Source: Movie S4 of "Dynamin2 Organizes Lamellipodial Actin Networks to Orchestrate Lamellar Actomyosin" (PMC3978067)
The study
The authors deplete the large GTPase dynamin2 from cultured human osteosarcoma (U2-OS) cells with siRNA, put back normal or mutant rat dynamin2, and film actin-associated proteins near the cell edge in living cells plated on fibronectin-coated glass.

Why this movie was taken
It shows a dynamin2-depleted cell transiently expressing mCherry-dyn2-K5E5, a mutant with five lysine-to-glutamate changes in the stalk, previously reported to bind actin filaments less well. GFP-α-actinin, an actin crosslinking protein, marks a subset of actin filaments. Three stacked panels show the same field: merge (top), mCh-dyn2-K5E5 in grey (middle), GFP-α-actinin in grey (bottom). Colours in the merge are swapped: the mCherry mutant is shown green and GFP-α-actinin red. Single focal plane, one frame every 5 s, 121 frames; playback is 60x real time. No clock or scale bar is visible in the frames supplied.

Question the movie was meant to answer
Where is this mutant dynamin2 found near the cell edge, and how are α-actinin-marked structures arranged and how do they behave over time?

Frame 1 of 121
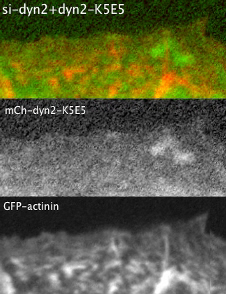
The edge of a spreading U2-OS cell is an actin machine: filaments polymerize against the membrane in the lamellipodium, flow rearward, and in the lamella behind are reorganized by crosslinkers and myosin II into bundles and arcs, some anchored to fibronectin through adhesions. α-Actinin crosslinks filaments, so GFP-α-actinin reports where networks are being consolidated. Dynamin2 is best known for severing endocytic vesicles, but it also binds actin through its stalk and, through its proline-rich tail, partners such as cortactin. With endogenous dynamin2 depleted, the K5E5 mutant tests what remains when direct filament binding is weakened.

At the start, α-actinin is sparse in a peripheral band and concentrated behind it in irregular, poorly aligned clumps rather than evenly spaced arcs. One thick bundle is the exception, sending a thin radial fibre toward the membrane; near it the edge extends a pointed protrusion. The mutant is mostly diffuse and draws no continuous line along the membrane, whereas wild-type dyn2 lines the edge of a rescued cell in a companion movie of this study. It does gather in two patches just behind the edge, flanking that fibre and largely avoiding the brightest α-actinin. It can therefore still be locally enriched, perhaps through binding partners, residual actin affinity or membrane, although thicker cytoplasm or a ruffle could also brighten it.

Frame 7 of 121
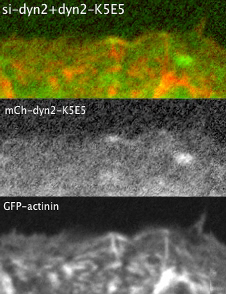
The cell is remodelling its margin within 30 s, while the crosslinked network deeper in the lamella barely changes. α-Actinin strengthens into a thin rim along the membrane, capping a short radial fibre and sagging inward between that fibre's tip and the tip of the long one. This is what an edge under tension between two supported points would look like, though a small ruffle or fold could do the same. The pointed protrusion narrows to a thin spike.

The mutant redistributes too. Of the two patches, the one nearer the short fibre fades over about 20 s, while the other persists and becomes more compact. Neither change has an obvious α-actinin counterpart, so local recruitment and release now seem likelier than thicker cytoplasm. By contrast, the mutant's new streak at the edge overlaps the α-actinin rim; there, shared actin association and simple membrane folding remain hard to separate.

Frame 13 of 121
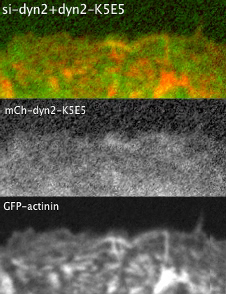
The mutant's local enrichment is short-lived. The compact patch beside the long radial fibre drifts slightly inward, then fades over roughly 20 s to near background. Before fading, the mutant briefly forms a faint band from the patch toward that fibre's tip. The neighbouring α-actinin bundle stays intact, so this pool is not a stable part of the crosslinked network. Release of bound protein or a ruffle collapsing rearward would fit; a passing fold now deserves more weight than I gave it.

The α-actinin rim over the short fibre has thickened and moved inward a little, with dimmer cytoplasm now ahead of it. It therefore looks less like a membrane cap and more like a bundle being consolidated behind the edge, probably carried by retrograde flow. The mutant's weak streak moves back with it, hinting at residual or partner-mediated actin association. Elsewhere the margin protrudes in small uneven lobes, while the deeper α-actinin clumps remain disordered.

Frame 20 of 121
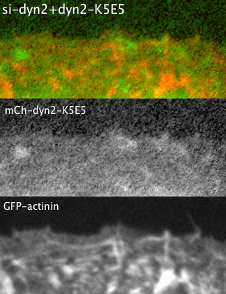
The cell is turning loose peripheral actin into a transverse bundle while pushing out new membrane ahead of it. From the short radial fibre, the α-actinin rim lengthens along the margin into a thin, inward-bowed strand resembling a young arc. The edge outside that strand flattens and draws back over about 20 s, whereas at the fibre a small point forms and broadens into a fresh lobe. Probably contraction and rearward flow gather filaments between anchored fibres as new polymerization drives the lobe. Crosslinkers can thus still build bundles here, although the deeper clumps stay disordered.

The mutant streak keeps moving inward in step with the α-actinin rim for most of the interval, which fits coupling to the flowing network, whether by residual actin affinity, a partner or attached membrane. Its far end then condenses into a patch beside the short fibre, off the bright α-actinin. Another patch gathers far along the margin and lasts at least 25 s without matching α-actinin gain, favouring local recruitment over thickness. Fainter patches stand on both sides of the long fibre's tip. The slender spike bends, so it is probably not firmly attached along its length.

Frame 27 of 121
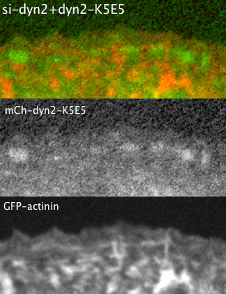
The cell has switched this stretch of margin from pinned and scalloped to protruding. New lamellipodium widens from the lobe at the short radial fibre, fills the hollows on both sides and reaches past the long fibre's tip, most visibly in the last 10–15 s. The slender spike disappears within about 15 s, withdrawn, absorbed or out of focus. The long fibre holds its place, consistent with anchorage, while the small transverse strand beside it slips inward, as retrograde flow would produce. The longer bowed strand becomes fainter and more diffuse, so my "young arc" has not matured.

The mutant collects in a row of patches behind the advancing edge, including two beyond the long fibre that strengthen over 20–30 s. They do not advance with the membrane and still miss the brightest α-actinin, suggesting recruitment at the rear of the lamellipodium, perhaps through partners. The distant patch persists and broadens, so enrichment is not always as brief as I had suggested.

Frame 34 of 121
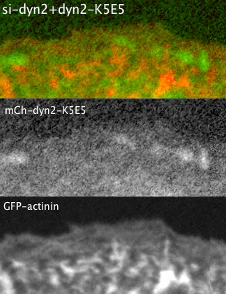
The cell concentrates its protrusion into one broad lamellipodial lobe spanning the two radial fibres, while the margin on the short-fibre side loses its points and flattens. α-Actinin stays dim and even in the new lobe. Control and wild-type-rescued cells in companion movies carry a bright α-actinin band in this zone, so the weak signal may mean poor crosslinking rather than simply young network, although some depleted cells keep such a band. Behind the lobe, the transverse strand beside the long fibre fades over about 20 s instead of thickening, and the long fibre's outer end dims, widening the gap between it and the membrane. Assembly at the front is therefore outpacing consolidation here, although the deep clumps persist.

The mutant partly follows this advance: from about 10 s a patch appears farther forward in the lobe and spreads into an oblique band as the one behind it fades. My claim that the patches do not advance was too broad; renewal farther forward fits better than rigid transport. Beyond the long fibre, two patches persist, the outer one stretching radially. The distant patch flattens and keeps sliding inward at the steady pace it has had since it formed, as nearby peripheral actin also does, so this pool may be carried by retrograde flow.

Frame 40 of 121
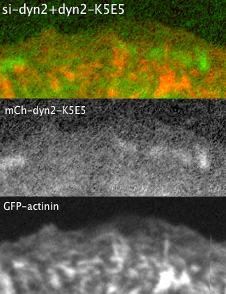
The cell carries its protrusion sideways, past the long radial fibre, so lamellipodium now covers the previously lagging margin there. The lobe's front carries very little α-actinin and its edge blurs, suggesting thin new network, though slight lifting out of focus would look similar. Behind the lobe's middle, α-actinin broadens from a clump into an arched, looped structure over the last 15–20 s, so crosslinking resumes at the rear of the protrusion but makes no straight, evenly spaced arc. The long fibre stays put, again consistent with anchorage.

The mutant's oblique band weakens and slips slightly inward instead of following the front. Near the long fibre, the inner of the two outer patches dims and spreads while the outermost stays bright, leaving a faint, broken band around the fibre's tip. The distant patch persists, edging inward as the nearby margin retracts; a small new lobe between it and the main protrusion lacks obvious enrichment. Protrusion alone is thus not enough to recruit the mutant, qualifying my link to edge behaviour.

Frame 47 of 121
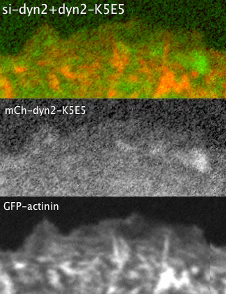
The cell is breaking its broad front into separate protrusions. The small lobe near the distant patch grows into a pointed triangle within about 15 s as the margin beside it draws back, while beyond the long fibre the edge pushes out into a blunt corner. The main lobe slows, and its smooth front turns ragged. Behind it, the arched α-actinin structure opens into splayed, more radial strands, and the long fibre's outer end brightens again. Filaments are probably being bundled along radial tension lines rather than into a transverse arc, so I would now read that loop as a transient arrangement.

The distant mutant patch fades over roughly 20 s during the local retraction, after persisting for well over a minute. The two patches beyond the long fibre merge into a broad, bright wedge in an α-actinin-poor region, behind the advancing corner. A faint mutant haze appears late in the triangular lobe, so recruitment there may simply lag protrusion, softening my earlier view.

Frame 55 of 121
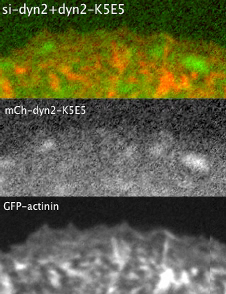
The cell evens out its margin: separate protrusions stall and draw back while the hollows between them fill. The main lobe's front and the blunt corner beyond the long fibre retreat, whereas the notch beside the triangular lobe closes, leaving a broad, finely scalloped edge. The retreating membrane meets the tip of the long fibre, where over the last 15–20 s α-actinin builds a short oblique cap. The fibre itself hardly moves, so it probably acts as an anchored prop against which edge filaments are gathered, though a small fold could look similar. The splayed strands and deep clumps persist without becoming arcs.

The mutant's haze in the former triangular lobe condenses into a compact patch as the lobe's tip pulls back, strengthening the idea that recruitment lags protrusion. A weaker patch beside the long fibre dims and recovers but never leaves, and as the cap forms a thin, faint mutant line traces it. The bright wedge contracts into an oval and shifts slightly toward that fibre, still in α-actinin-poor cytoplasm, so simple thickness again explains it poorly.

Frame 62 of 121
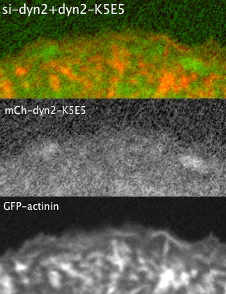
The cell is now gathering peripheral actin into a continuous edge bundle hung over the long radial fibre. α-Actinin's short oblique cap lengthens within about 20 s into a peaked strand that runs down both sides of the fibre's tip. Beyond the fibre, the membrane draws back and curves inward along the strand, while the margin farther along stays nearly still. A strand that lasts and lengthens makes a passing fold less likely; filaments are probably being bundled under tension, with the fibre as an anchored prop. A fainter strand forms just behind the smoothing front of the main lobe. Most deep clumps stay disordered, but one behind the distant margin stretches into an oblique bundle.

The mutant joins the edge bundle only as a faint line. Its oval beside the fibre dims over the last 10–15 s as the nearby edge retracts, and the weaker patch fades. In the former triangular lobe, the compact patch stretches obliquely while sliding inward, then dims in the final frame, where slight defocus may contribute. Building an α-actinin bundle therefore neither requires nor strongly recruits this mutant.

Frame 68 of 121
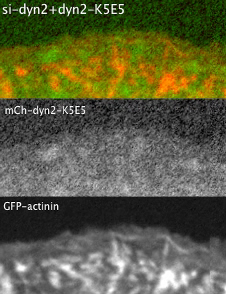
The cell restarts protrusion around its new edge bundle. Beyond the long radial fibre, membrane fills the inward curve mostly in the last 10–15 s, leaving the peaked α-actinin strand set back behind a thin margin and somewhat dimmer. New polymerization is probably outrunning the tension that shaped that edge. The fibre keeps its place, but its inner stretch pales where it joined the thick bundle behind, so the link between edge and deep bundle is weakening. Across the main lobe, a faint strand now connects this fibre's tip to the central radial strand, so bundling continues between supports. The distant margin evens out as the remnant of the triangular lobe draws back and the hollows beside it fill.

The mutant's oval beside the long fibre shrinks and loses about a third of its contrast over 30 s, but it remains visible after more than three minutes of enrichment there. It fades even as the edge re-advances, so retraction alone cannot explain loss. The patch in the former triangular lobe persists and slides inward; its earlier dimming was therefore not lasting release. A faint new patch appears behind the main lobe's front.

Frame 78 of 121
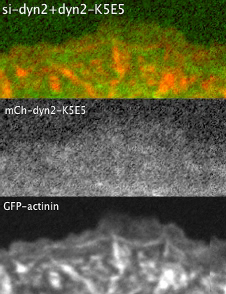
The cell now hangs a clear transverse bundle between two radial supports and pushes new lamellipodium out beyond it. α-Actinin's faint link between the central radial strand and the long fibre sharpens within about 10 s into an inward-sagging strand, then persists; tension between anchored ends probably shapes it. The central strand also compacts into a more solid bundle, and another strand runs from its tip along the distant margin. Ahead of the sagging strand, an α-actinin-poor lobe swells, fastest over the last 15–20 s, so protrusion again runs ahead of crosslinking. Short arcs can form here, although the deep clumps stay irregular.

The mutant briefly gathers at the central strand's tip for about 15–20 s, overlapping α-actinin, and disperses as the lobe emerges there; recruitment thus need not lag protrusion. The patch near the sagging strand lasts most of the interval and slides inward at the strand's own pace, as if carried by the same flow. The oval beyond the long fibre takes another 40 s or so to fade. The former triangular lobe's patch keeps sliding inward and weakens only late, when slight defocus may contribute.

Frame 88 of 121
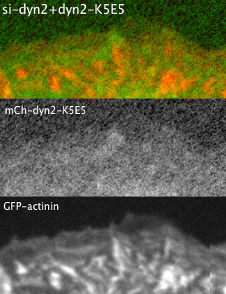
The cell abandons half of its new lobe and dismantles the bundle behind it. The lobe peaks over the central radial strand for about 15 s, then over the next 20 s collapses there to the strand's tip, leaving a thin spike that shortens. Between the two supports the lamellipodium first dims and blurs, perhaps lifted as a ruffle, then sharpens in the last 5–10 s into a distinct, smaller lobe. The sagging α-actinin strand loosens into short, fine streaks as this happens, so the short arc I described did not mature. Both radial supports hold their places, consistent with anchorage. Along the distant margin, the edge advances while its transverse strand slips inward, separating from the membrane as retrograde flow would produce.

The mutant gathers again at the central strand's tip, faintly as the lobe collapses, then as a compact patch that brightens and broadens over the last 15 s. It sits at and just ahead of bright α-actinin. Recruitment here follows local withdrawal, though folded membrane could contribute; reuse of this site suggests a persistent local cue, possibly adhesion or a binding partner.

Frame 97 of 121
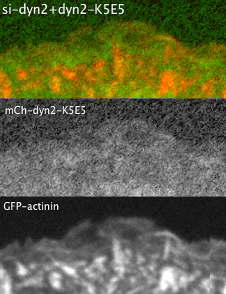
The cell revives the half of the lobe it had just abandoned while the half between the supports collapses within about 20 s. New lamellipodium rises on the distant side of the central radial strand, spreads over its tip within about 25 s, then bulges back toward the long fibre, leaving a separate shoulder behind; protrusion thus travels sideways in both directions. Unlike earlier, thinner lobes, this one develops an α-actinin band along its front with dimmer cytoplasm behind. This could be early edge bundling, but a lifted ruffle would look similar. At the long fibre's tip, α-actinin sharpens again into an arched cap as the membrane falls back onto it. Both supports stay put, so bundling recurs at this probably anchored site. The distant transverse strand fades without maturing.

The mutant's patch at the central strand's tip persists as the lobe passes over it, paling and sliding slightly inward along the strand. Renewed protrusion therefore does not disperse it this time, unlike the earlier loss at this site. Late, faint mutant bands follow the lobe's front and the cap, where weak actin association and folded membrane remain inseparable.

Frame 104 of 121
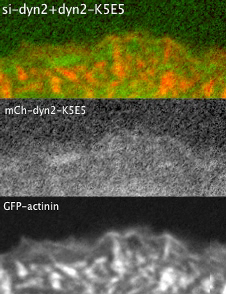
The cell withdraws the revived lobe and gathers what remains of its edge onto the two radial supports. The separate shoulder goes first, blurring and vanishing within about 10 s. The main lobe then shrinks from its distant side toward the long fibre, and its frontal α-actinin band breaks up on the way. Blur and rapid collapse favour a poorly attached ruffle over the early edge bundling I considered. As it falls back, α-actinin caps the central strand's tip over the last 15–20 s and joins a scalloped rim reaching toward the long fibre, whose own arch becomes a sharper peak. Both supports hold, so filaments are probably gathered under tension between anchored sites.

The mutant strengthens behind the withdrawing shoulder from a faint patch already there, becoming an elongated patch that is brightest at the end, in an α-actinin-poor strip ahead of a bright oblique bundle. The pool at the central strand's tip remains as a weak patch, still creeping inward and now set back behind the new cap. Retraction may favour recruitment, but again α-actinin bundling does not draw the mutant to the edge.

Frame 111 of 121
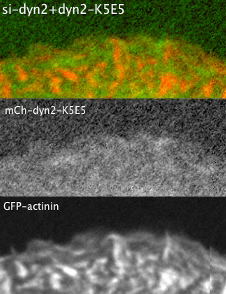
The cell stops withdrawing and restarts protrusion mainly on one side. Between the supports, the edge draws back for about 10 s and then holds, with no new advance. On the distant side of the central strand, thin, α-actinin-poor lamellipodium spreads outward from about 15 s, while the margin still farther along retreats; beyond the long fibre there is only a slight bulge. α-Actinin's scalloped rim softens and slips inward from a nearly stationary edge, and on the distant side the former edge strand lies deeper as oblique streaks, as retrograde flow would produce. The supports again hold, while the peak over the long fibre loses its sloping arms, so this edge bundling is reversible rather than a step to a stable arc.

The mutant gathers just inside the long fibre's tip, beside rather than on bright α-actinin, brightening over about 15–20 s and weakening slightly at the end. The edge beside it is almost still, so this gain needs neither strong protrusion nor withdrawal. The elongated patch keeps most of its brightness, dimming only slightly late, and a smaller one beyond the long fibre comes and goes, consistent with local recruitment and release.

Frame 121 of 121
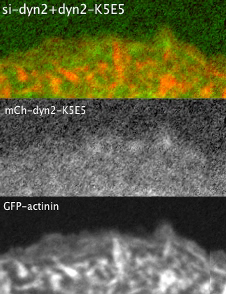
The cell ends the movie still protruding unevenly. On the distant side of the central strand, separate lobes merge into one broad lamellipodium with dim α-actinin, while the margin between the supports flattens. At the long fibre's tip, a fine point appears within about 15 s and broadens, mostly in the last 10 s, into a blunt knob. The central strand loses its hooked cap, but both supports hold, so anchored bundles outlast the edge structures built on them.

The mutant patch by the long fibre stretches obliquely toward the tip as the point forms, then compacts just ahead of bright α-actinin, at the knob's base; recruitment near new protrusion fits, though folded membrane could contribute. The former elongated patch condenses into a small spot that brightens for 15–20 s before fading. Over ten minutes, the mutant has thus formed local, mostly transient patches, often off the bright α-actinin, but never the continuous edge band that wild-type dyn2 makes in a companion rescue movie. α-Actinin's short bundles never matured into regular arcs; one cell cannot show that K5E5 alone is responsible.

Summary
At this cell margin, actin polymerization probably drives repeated protrusion, while crosslinking, tension and retrograde flow remodel the network behind it. Lamellipodium filled the scalloped edge by about 130 s, broke into separate lobes by 230 s and evened out by 270 s. A tall lobe half-collapsed by about 420 s, and further lobes rose and fell until 600 s. Two α-actinin-rich radial bundles kept their positions along the margin, as dorsal stress fibres growing from leading-edge adhesions would in U2-OS cells [PMC3718327]; adhesions are not marked here. The central one thickened into a solid strand by about 300 s; the long one lost its inner link to the thick bundle behind it from about the same time, while its outer part persisted. Thin α-actinin strands formed between and over them, then dispersed within about a minute or two. Deeper clumps crept slowly inward and stayed irregular, although one behind the distant margin stretched into an oblique bundle by about 330 s. The dyn2 mutant, largely diffuse, gathered into patches behind the edge, lasting from about 15 s to over four minutes. Several slid steadily inward, at speeds similar to or somewhat above those of nearby peripheral α-actinin and faster than the deep network. Patches were brightest before about 350 s; diffuse signal fell by only about a fifth, so bleaching explains part of the later dimness at most.

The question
The movie answers much of it. Dyn2-K5E5 is mostly diffuse, with local patches just behind the edge, commonly off the bright α-actinin (frames 1, 27 and 55) but sometimes on an edge rim or at radial-bundle tips (frames 7, 88 and 121). It never forms a continuous band along the membrane, whereas wild-type dyn2 does so in a rescued cell (Movie S2). α-Actinin forms irregular clumps, a few radial bundles and short-lived transverse strands, without regularly spaced arcs. It also lacks the bright edge band seen in control (Movie S6) and wild-type-rescued cells, and resembles the depleted cell of Movie S6. This suggests that the mutant restores neither dyn2's edge localization nor edge crosslinking. That remains tentative: these are single cells with different tags, and depleted cells in Movies S1 and S7 keep some α-actinin at the edge.

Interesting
1. The mutant loses the edge band yet still forms patches that usually lack a matching α-actinin gain. Partners such as cortactin, or membrane, may recruit it despite weakened filament binding. I am fairly sure of both observations in this cell, unsure of the mechanism. Test by co-imaging cortactin, F-actin and a membrane marker, and by removing the proline-rich domain from K5E5.

2. Several patches move rearward, and an early streak moved in step with an α-actinin rim for about a minute. The mutant at the central bundle's tip, from about 415 s, also slid inward for nearly two minutes, surviving a passing lobe. This pool may be coupled to flowing actin through residual affinity or a partner, but receding membrane folds could mimic it. The motion is clear; confidence in coupling is moderate. Not all patches move this way. Test with F-actin speckles and TIRF imaging of mutant and wild-type protein.

3. Edge strands dissolve while radial bundles persist, and the central one thickens. Arc maturation may fail after initial bundling, perhaps because myosin II does not align: in Movie S1, myosin forms arcs in the control cell but stays scattered in the depleted one. I am confident in the contrast, not in the cause. Test with myosin light chain imaging and strand lifetimes in wild-type-rescued, mutant-rescued and depleted cells.

